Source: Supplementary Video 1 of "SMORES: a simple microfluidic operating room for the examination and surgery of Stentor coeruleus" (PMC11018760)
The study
The authors build a silicone (PDMS) chip in which one live Stentor, a large, highly motile single-celled ciliate, is held in a small chamber (cage trap). The trap's ceiling can be lowered by pressure to press the cell against the glass, for imaging or microsurgery.

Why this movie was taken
To measure cell motility in the trap. This is the compressed condition; a companion movie shows an uncompressed cell. No drug treatment or fluorescent marker is described for this movie; it is a single greyscale transmitted-light view from above. The nested hexagonal lines are features of the trap, which has a cage wall and an inner confining ring; channels lie outside it. The blue outline and green square are not explained in the caption; they are presumably the software-detected cell outline and its centroid. The printed clock runs from 0.0 to 179.0 s, about 0.6 s per frame. Scale bar 200 µm.

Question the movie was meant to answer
How do the position and shape of a cell under compression behave over about 3 min?

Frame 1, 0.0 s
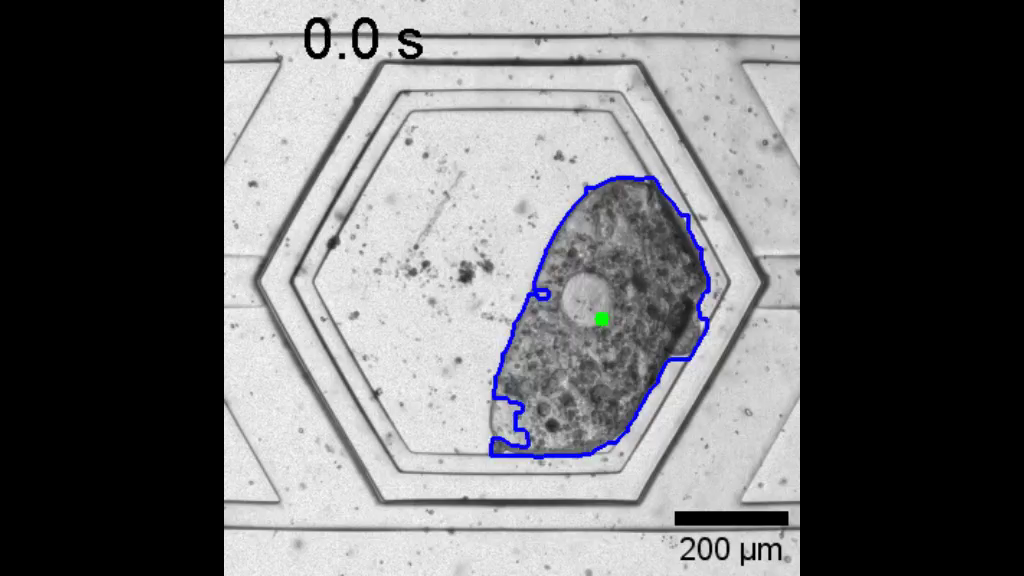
Stentor coeruleus is a single giant cell that is normally trumpet-shaped. From other work, rows of body cilia drive its swimming, a band of larger oral cilia sweeps in food, and a holdfast at the narrow end anchors it. Cortical microtubule bundles help it extend, while calcium-triggered contractile fibres (myonemes) can shorten it within milliseconds. As a freshwater cell it takes up water by osmosis, which a contractile vacuole collects and expels. The experiment asks how much of this motility and shape change survives when the ceiling presses the cell against the glass.

At the start, the cell is a broad, flattened body about 550 by 300 µm, lying along one side of the inner ring with no recognisable trumpet or holdfast. Its cytoplasm is crowded with granules and round inclusions, probably food vacuoles and pigment granules. A clear sphere about 90 µm wide is probably the contractile vacuole, filled with fluid, though another large vacuole is possible until it is seen to empty. The darker margin facing the ring may be thicker or folded cortex. Cilia are not resolved. A pale lobe of the cell extends beyond the traced outline at its lower end, so notches there are not true shape changes.

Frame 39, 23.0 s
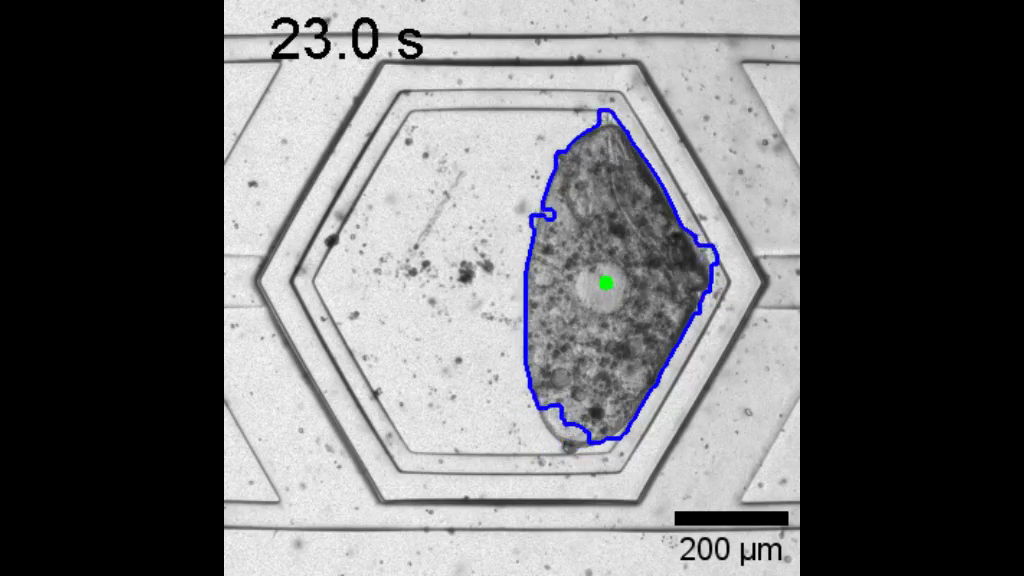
The compressed cell is still moving: it turns by roughly 20° and creeps along the ring, while its length stays near 570 µm. Its lower end swings toward the ring as its ring-facing side and upper end advance, so the upper end becomes a blunt point and the flank moulds into the ring's corner. The motion is smooth, with no sudden shortening, so myoneme contraction is an unlikely driver. Beating body cilia pushing against the glass and ceiling probably drive it; slow cortical shape change could contribute. Flow seems less likely because nearby debris stays put, though it may be stuck. The centroid shifts about 60 µm in 23 s, far slower than free swimming.

Fine lengthwise lines now show in the upper half, probably ciliary rows and pigment stripes flattened into view. The dark patch beside the ring travels with the cell, supporting folded or thick cortex. The clear vacuole stays about 90 µm wide and does not empty.

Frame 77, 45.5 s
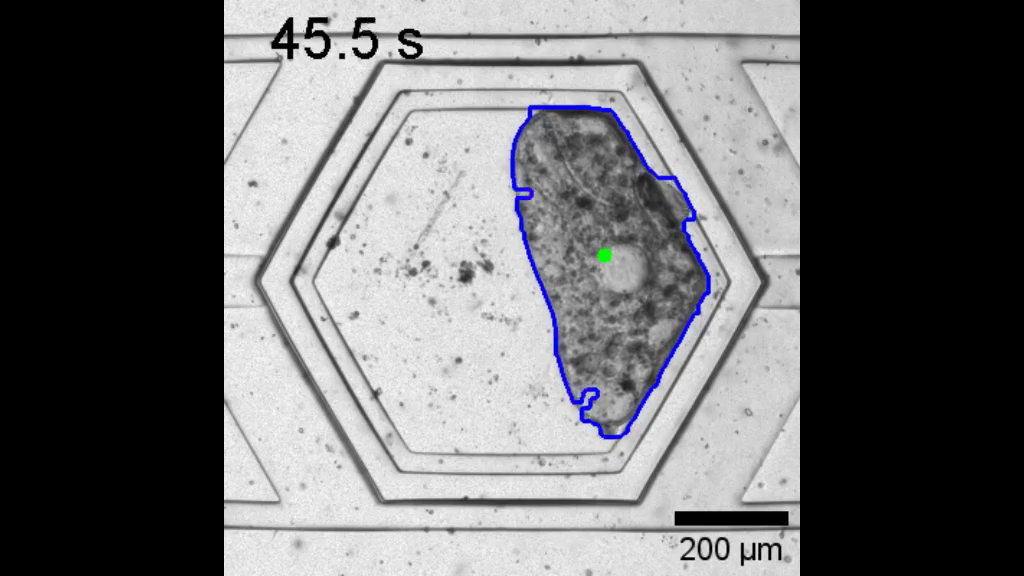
The cell keeps turning and creeping along the ring, which points to sustained propulsion rather than a brief adjustment to being pressed. Dark inclusions near its two ends swing together through about 20° while staying almost the same distance apart, so cortex and cytoplasm turn largely as one body, with little internal streaming. The centroid advances about 50 µm, roughly 2 µm/s, at a steady pace. Coordinated ciliary beating against the confining surfaces remains the likeliest drive, though cilia are still unresolved.

The wall shapes the soft body as it passes: the dark patch slides about 100 µm past the ring's corner while a bulge stays at the corner, so that bulge is moulded by the ring. The leading end flattens and broadens against the next wall as the trailing end narrows. A pale fringe travels with the dark patch, perhaps thin cortex or part of the oral region. The large vacuole rides along without emptying.

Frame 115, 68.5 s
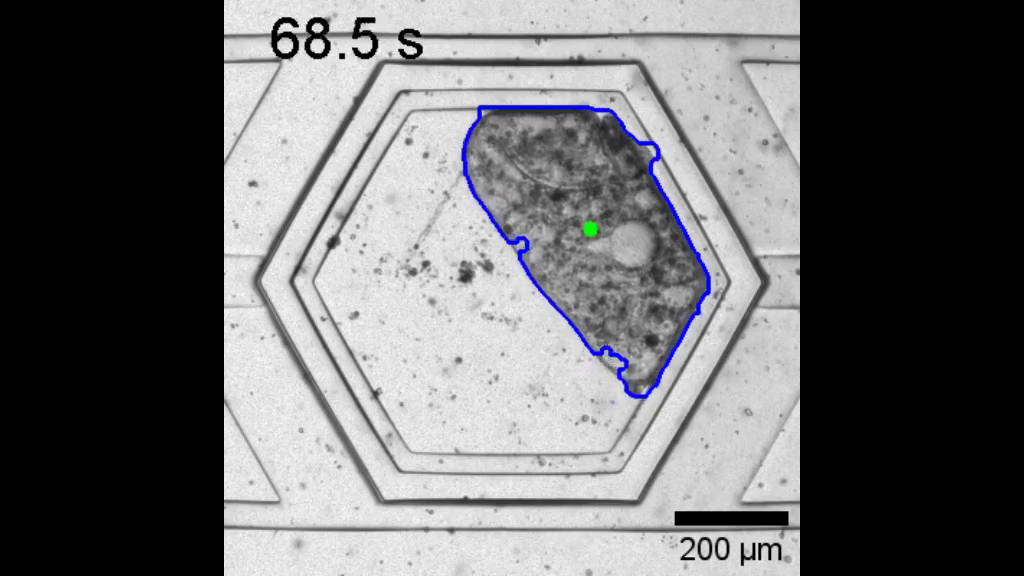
The compressed cell keeps gliding along the ring at about 2 µm/s, but it now deforms more as it turns, so "largely one body" no longer holds. The two dark inclusions swing another 20° or so while drawing about 10% closer together, and the ring-side dark patch slides roughly 130 µm, outpacing the vacuole beside it. A line in the leading half bends into an arc as that end spreads along the next wall. Cortex and cytoplasm are thus shearing and gradually shortening. Ciliary thrust blocked by the wall probably does this, though slow myoneme shortening could help; a rapid startle contraction does not fit. The curved line may be a cortical fold or the oral band's edge rather than a body ciliary row.

From about 57 s, the large vacuole gains a clear, tapering extension toward the cell's middle. This could be a collecting canal swelling, a smaller vacuole joining, or squeezing by the cytoplasm. The sphere has not emptied, so its contractile identity remains unproven.

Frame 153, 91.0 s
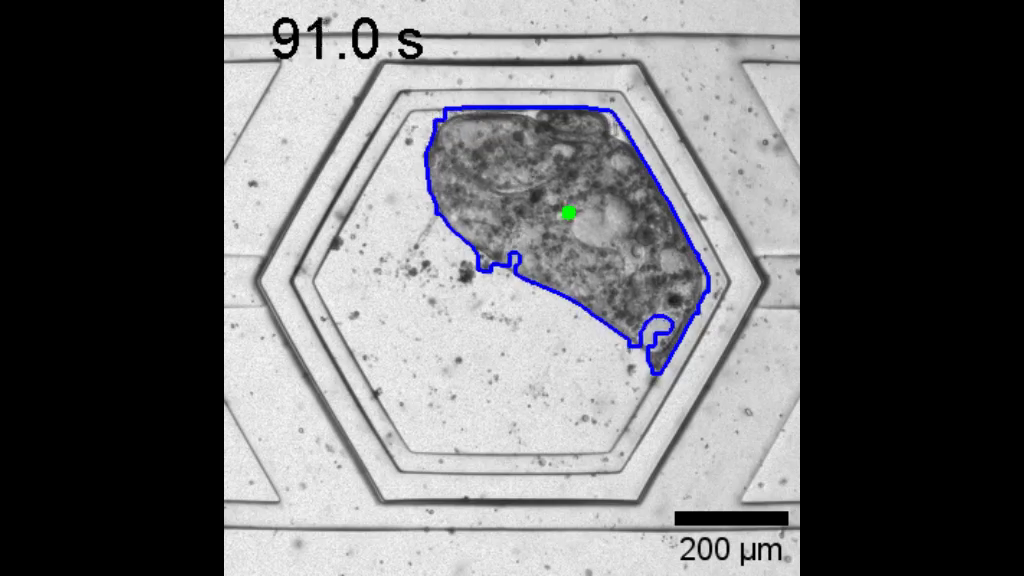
The large vacuole now reorganises, strengthening the case that it is part of the contractile vacuole system. Its side extension swells steadily; from about 83 s the original sphere shrinks, then loses its sharp edge, leaving one broad clear compartment about 100 µm across. A swelling collecting canal or neighbouring vacuole that merges with it fits better than passive squeezing. The sphere could instead have discharged outside while its replacement filled, but total clear area did not fall, so expulsion is not shown.

The cell keeps creeping at about 2 µm/s and turns another 20°. Inclusions in its middle and trailing end keep their spacing, so the earlier shortening did not continue there. The ring-side dark patch is carried round the corner and becomes a rounded flap with a cleft beside it. This supports folded cortex, possibly near the oral region; the curved line turns with the cell. Sustained ciliary thrust against the walls remains the likeliest cause. The outline spans fluid gaps here, slightly biasing shape measurements.

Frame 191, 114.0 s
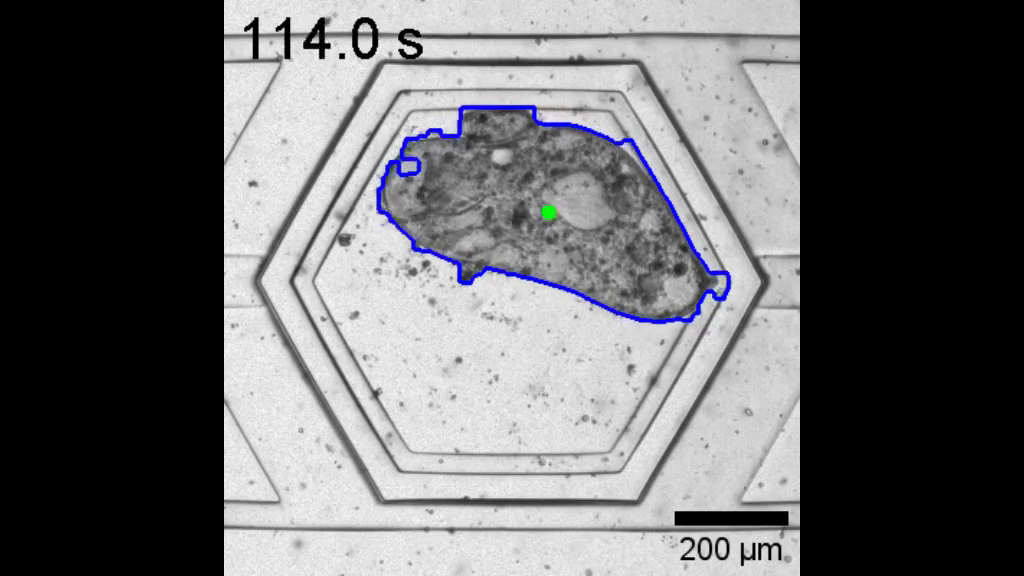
The compressed cell keeps pivoting as it creeps: inclusions in its middle and trailing end swing another 20° while their spacing falls only about 3%, and its centre advances roughly 1.5 µm/s. The leading end peels away from the wall and rounds into open space, leaving the dark flap as a local contact that slides about 135 µm forward. The tapered trailing tip is dragged along its wall and round the ring's corner by about 102 s. By about 108 s a narrow piece of it has slipped past the ring's inner edge, probably through a gap beneath the ring. Sustained ciliary thrust, with relaxation where the wall no longer presses, probably explains this. A loose particle ahead rocks to and fro and ends about 15 µm nearer the cell while most debris stays put, suggesting a local, perhaps ciliary, current rather than bulk flow.

The large vacuole regains a smooth edge by about 102 s and stays 100–115 µm across, so merging or reshaping is supported but expulsion is still unseen. Fine stripes cross it, probably overlying cortical rows. A separate irregular clear space rounds into a 35 µm vacuole by 99 s; its identity is uncertain. The curved line becomes fainter and broken by 114 s, favouring a changing fold, though focus could contribute.

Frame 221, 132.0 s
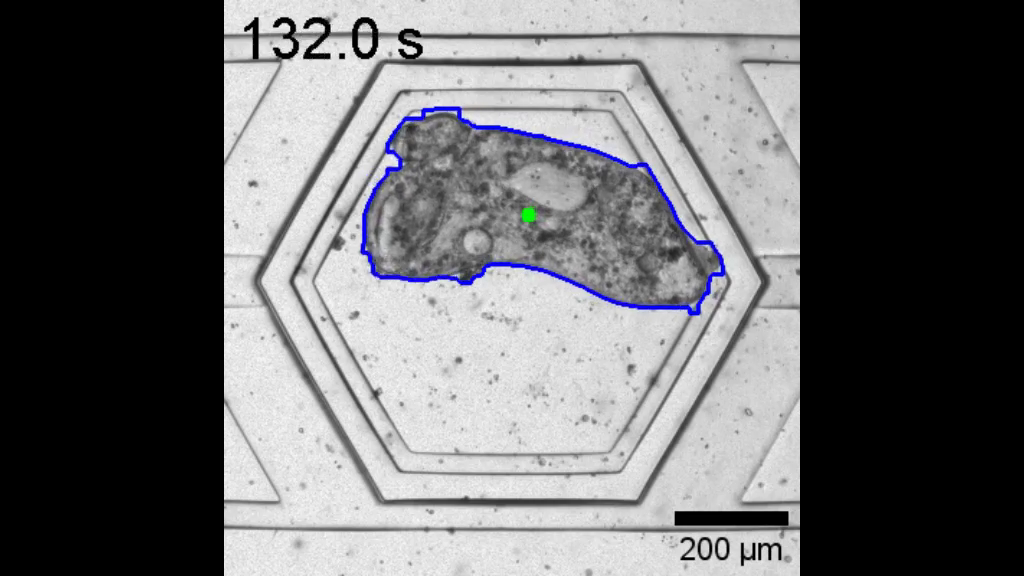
The cell keeps advancing while it bends and shears more strongly: its centre moves about 36 µm, slowing from roughly 2.6 µm/s in the first half of the interval to 1.4 µm/s in the second. The cytoplasm no longer travels as one body. Its ring-side half is carried forward, while a dark inclusion cluster deeper in the middle drifts about 55 µm rearward, cutting its distance to the trailing inclusion by over a fifth. Ciliary thrust against the walls probably drives this, as the leading end broadens against the next wall and the free flank becomes concave. The trailing end still slides along its wall at about 1.5 µm/s, but its tip stays wedged past the ring's inner edge, which probably adds drag. The change is gradual, so a startle contraction still does not fit. The fixed knob on the free flank is debris that lay there before the cell reached it.

The large vacuole stretches into a teardrop about 135 by 70 µm but stays clear, suggesting deformation rather than emptying. An irregular space rounds into a 50 µm vacuole by 120 s, while the 35 µm vacuole beside the flap flattens and fades, through squeezing, discharge or defocus.

The curved line sharpens again by 117 s around a striped oval, weakening my transient-fold reading; this may be the oral region.

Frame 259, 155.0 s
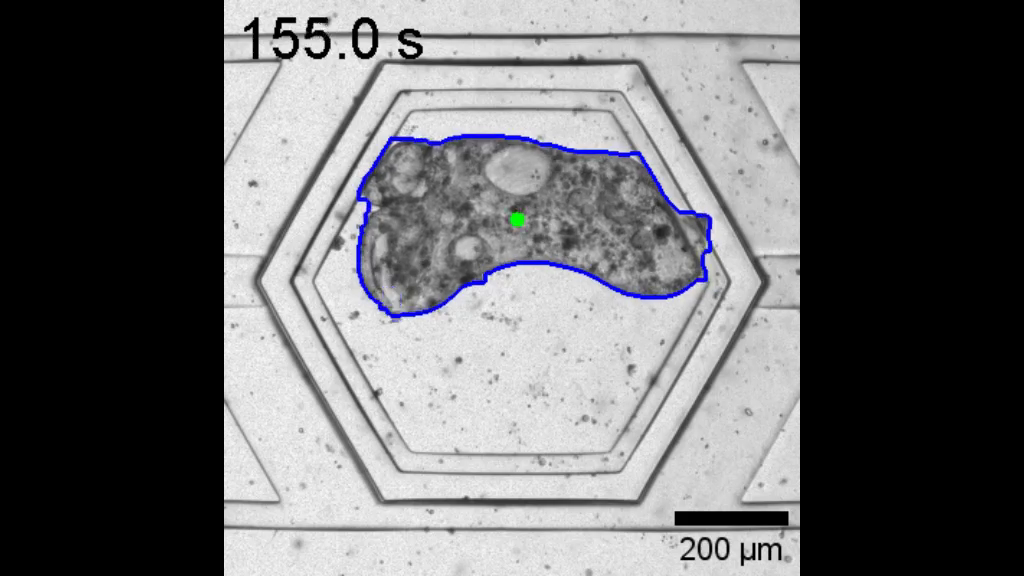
The compressed cell bends into a crescent more than it travels. Its leading end advances about 65 µm along the wall and its free flank becomes more concave, while its centre moves only about 20 µm, roughly 1 µm/s. Continued ciliary thrust steered by the wall probably explains this. Two obstacles may help to bend it: the inner side of the bend rests on the stuck debris, and part of the trailing end still lies past the ring's inner edge, sliding slowly along it. Slow cortical contraction along the concave side remains possible.

The cytoplasm still shears: the large vacuole moves about 60 µm forward, the smaller round one about 20 µm, and the dark central cluster drifts some 45 µm rearward and loosens. The cluster's distance to the trailing inclusion falls by nearly 30%, gradually, unlike a startle contraction.

The large vacuole rounds from a teardrop to about 115 by 80 µm with similar clear area, supporting reversible deformation without visible expulsion. Its dark specks stay put as it passes, so they are debris on the chamber surface rather than its contents. Clear rounded spaces appear in the flap, through filling, redistribution or focus. The striped oval becomes less distinct, leaving its oral identity uncertain.

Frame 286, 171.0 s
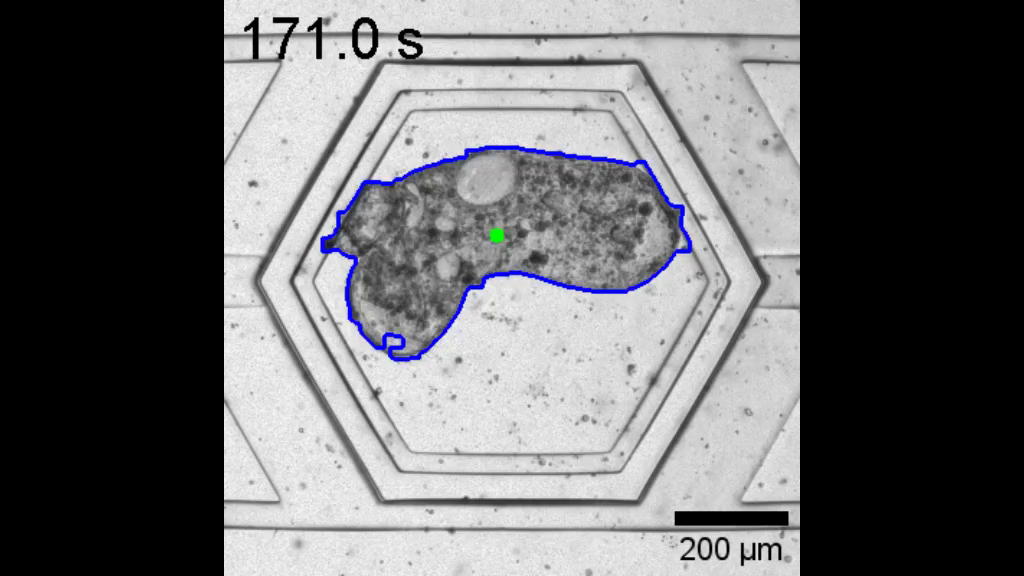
The compressed cell speeds up as its trailing end comes free. Tissue that had slipped past the ring's inner edge at the rear largely withdraws by about 167 s. Over the interval the centre moves about 45 µm, from roughly 1.5 µm/s in the first 5 s to 4–5 µm/s in the last 3 s. The leading lobe extends about 75 µm along the wall, and the line from large vacuole to trailing inclusion turns roughly 13° with little length change. Steady ciliary thrust, released as the rear contact gave way, probably explains this better than a stronger beat. By about 165 s a faint hairlike fringe edges the leading lobe, possibly cilia, though beating is not resolved.

The deep cytoplasm now joins the advance: from about 160 s a dark fragment of the central cluster stops drifting rearward and moves about 60 µm forward, and its distance to the trailing inclusion grows by about a quarter. The earlier shortening is thus partly reversible, which fits blocked thrust better than lasting contraction. The flap slides about 80 µm and the large vacuole 60 µm. The cleft between flap and lobe deepens as the cell bends; the flap's sharp tip partly reflects debris included in the outline. The large vacuole rounds to about 100 by 85 µm without emptying, while the smaller one becomes irregular, probably squeezed. A slender clear space emerges beside the flap, through filling, reshaping or focus.

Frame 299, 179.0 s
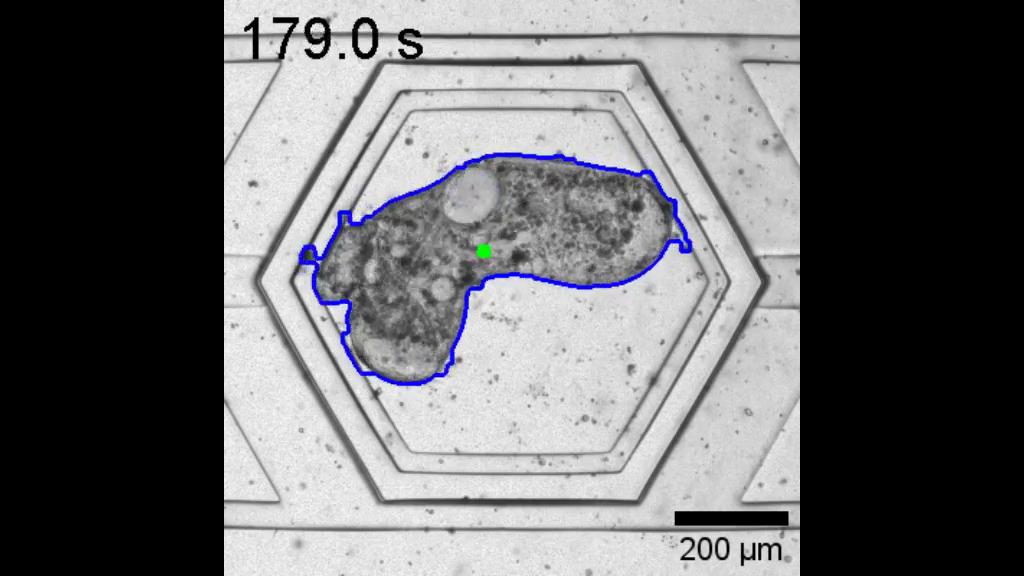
The compressed cell keeps up its faster travel: its centre advances about 37 µm in 8 s, roughly 4–5 µm/s. This supports release of the rear contact, with ciliary thrust against the surfaces still the probable drive. The trailing end draws some 15 µm off its wall, and the leading lobe pushes about 45 µm into open space. The flap slides into the ring's next corner and fills it, bending the cell into a sharper elbow. The inner side of the elbow stays on the stuck debris, which may act as a pivot.

The central dark inclusion continues forward by about 30 µm, and its distance to the trailing inclusion grows by almost another 10%, so the interior keeps recovering from its earlier shortening. A dark particle that had sat at the ring's edge separates from the flap, confirming debris at its tip.

The large vacuole rounds to about 98 µm and the smaller one regains a round shape, as expected when squeezing eases. The large vacuole has not visibly emptied in 3 min, so its contractile identity remains unproven. Compression slows and deforms this cell without immobilising it.

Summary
Stentor is a single giant ciliate that swims with rows of cilia and can shorten within milliseconds with its myonemes [PMC9663998]. Pressed flat, this cell never stopped moving. It crept along the ring with its centre advancing about 2 µm/s until 91 s. It turned in one direction throughout: its long axis swung about 95° by 114 s, then more slowly, to roughly 130° by 179 s, part of this from bending. Ciliary thrust against the confining surfaces is the probable drive, but beating was never resolved.

The wall shaped the soft body: a broad flattened form at 0 s became corner-moulded by 45.5 s. By about 108 s the trailing tip had slipped past the ring's inner edge. It slid along the ring but probably added drag: travel fell from about 2.6 µm/s just after 114 s to 1 µm/s by 132–155 s, and the cell bent into a crescent while its cytoplasm sheared. The tip was mostly free by about 167 s, travel rose to 4–5 µm/s, and the body formed an elbow by 179 s, its inner side resting on stuck debris. The large clear vacuole reorganised at 57–91 s, was squeezed and re-rounded, but never visibly emptied. No startle contraction was seen.

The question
The movie answers this clearly for this one cell, but only partly for compression in general. Position: the centroid moved about 240 µm net, along a path of roughly 370 µm (0.0, 45.5, 114.0, 155.0 and 179.0 s), so compression did not immobilise the cell. Shape: it changed gradually from a broad body (0.0 s) to a crescent (155.0 s) and a sharp elbow (179.0 s). Fine shape measures are less reliable, because the outline misses a pale lobe (0.0 s), spans fluid gaps (91 s) and includes debris (114.0 s).

The companion movie of an uncompressed cell shows a large contrast. That cell swam all over the trap at a median of about 67 µm/s, roughly 30 times faster, and reshaped within seconds. Its outline covered about 88,000 µm², against 130,000–150,000 µm² here, as expected if pressing flattens the cell. This supports a strong slowing by compression, but with one cell per condition, differences between cells are not excluded.

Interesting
1. The large vacuole gained an extension, then became one broader compartment (57–91 s), without visible discharge by 179 s. Its clear area rose by roughly a third between 68.5 and 114 s, then held nearly steady. This could be part of the contractile vacuole system filling, perhaps with expulsion delayed by pressure; flattening could also enlarge the outline. Reorganisation: fairly sure; identity and delay: unsure. Test: record longer while varying osmolarity and pressure, with a contractile-vacuole membrane marker.

2. Inner cytoplasm drifted rearward while the ring-side half advanced (114–155 s), then moved forward again from about 160 s as the rear came free. This suggests thrust works against a deformable interior, with the wedged tail and the stuck debris as possible obstacles. Shear: fairly sure; cause: moderate. Test: track injected beads while imaging cilia at high speed, with and without ciliary inhibition, in a debris-free trap.

3. No rapid shortening was seen despite sustained pressing and wall contact. The cell may have habituated before recording, or the ceiling may block shortening. Absence in these frames: fairly sure; explanation: a guess. Test: film pressing from its onset with calcium imaging, then tap the cell at graded pressures.

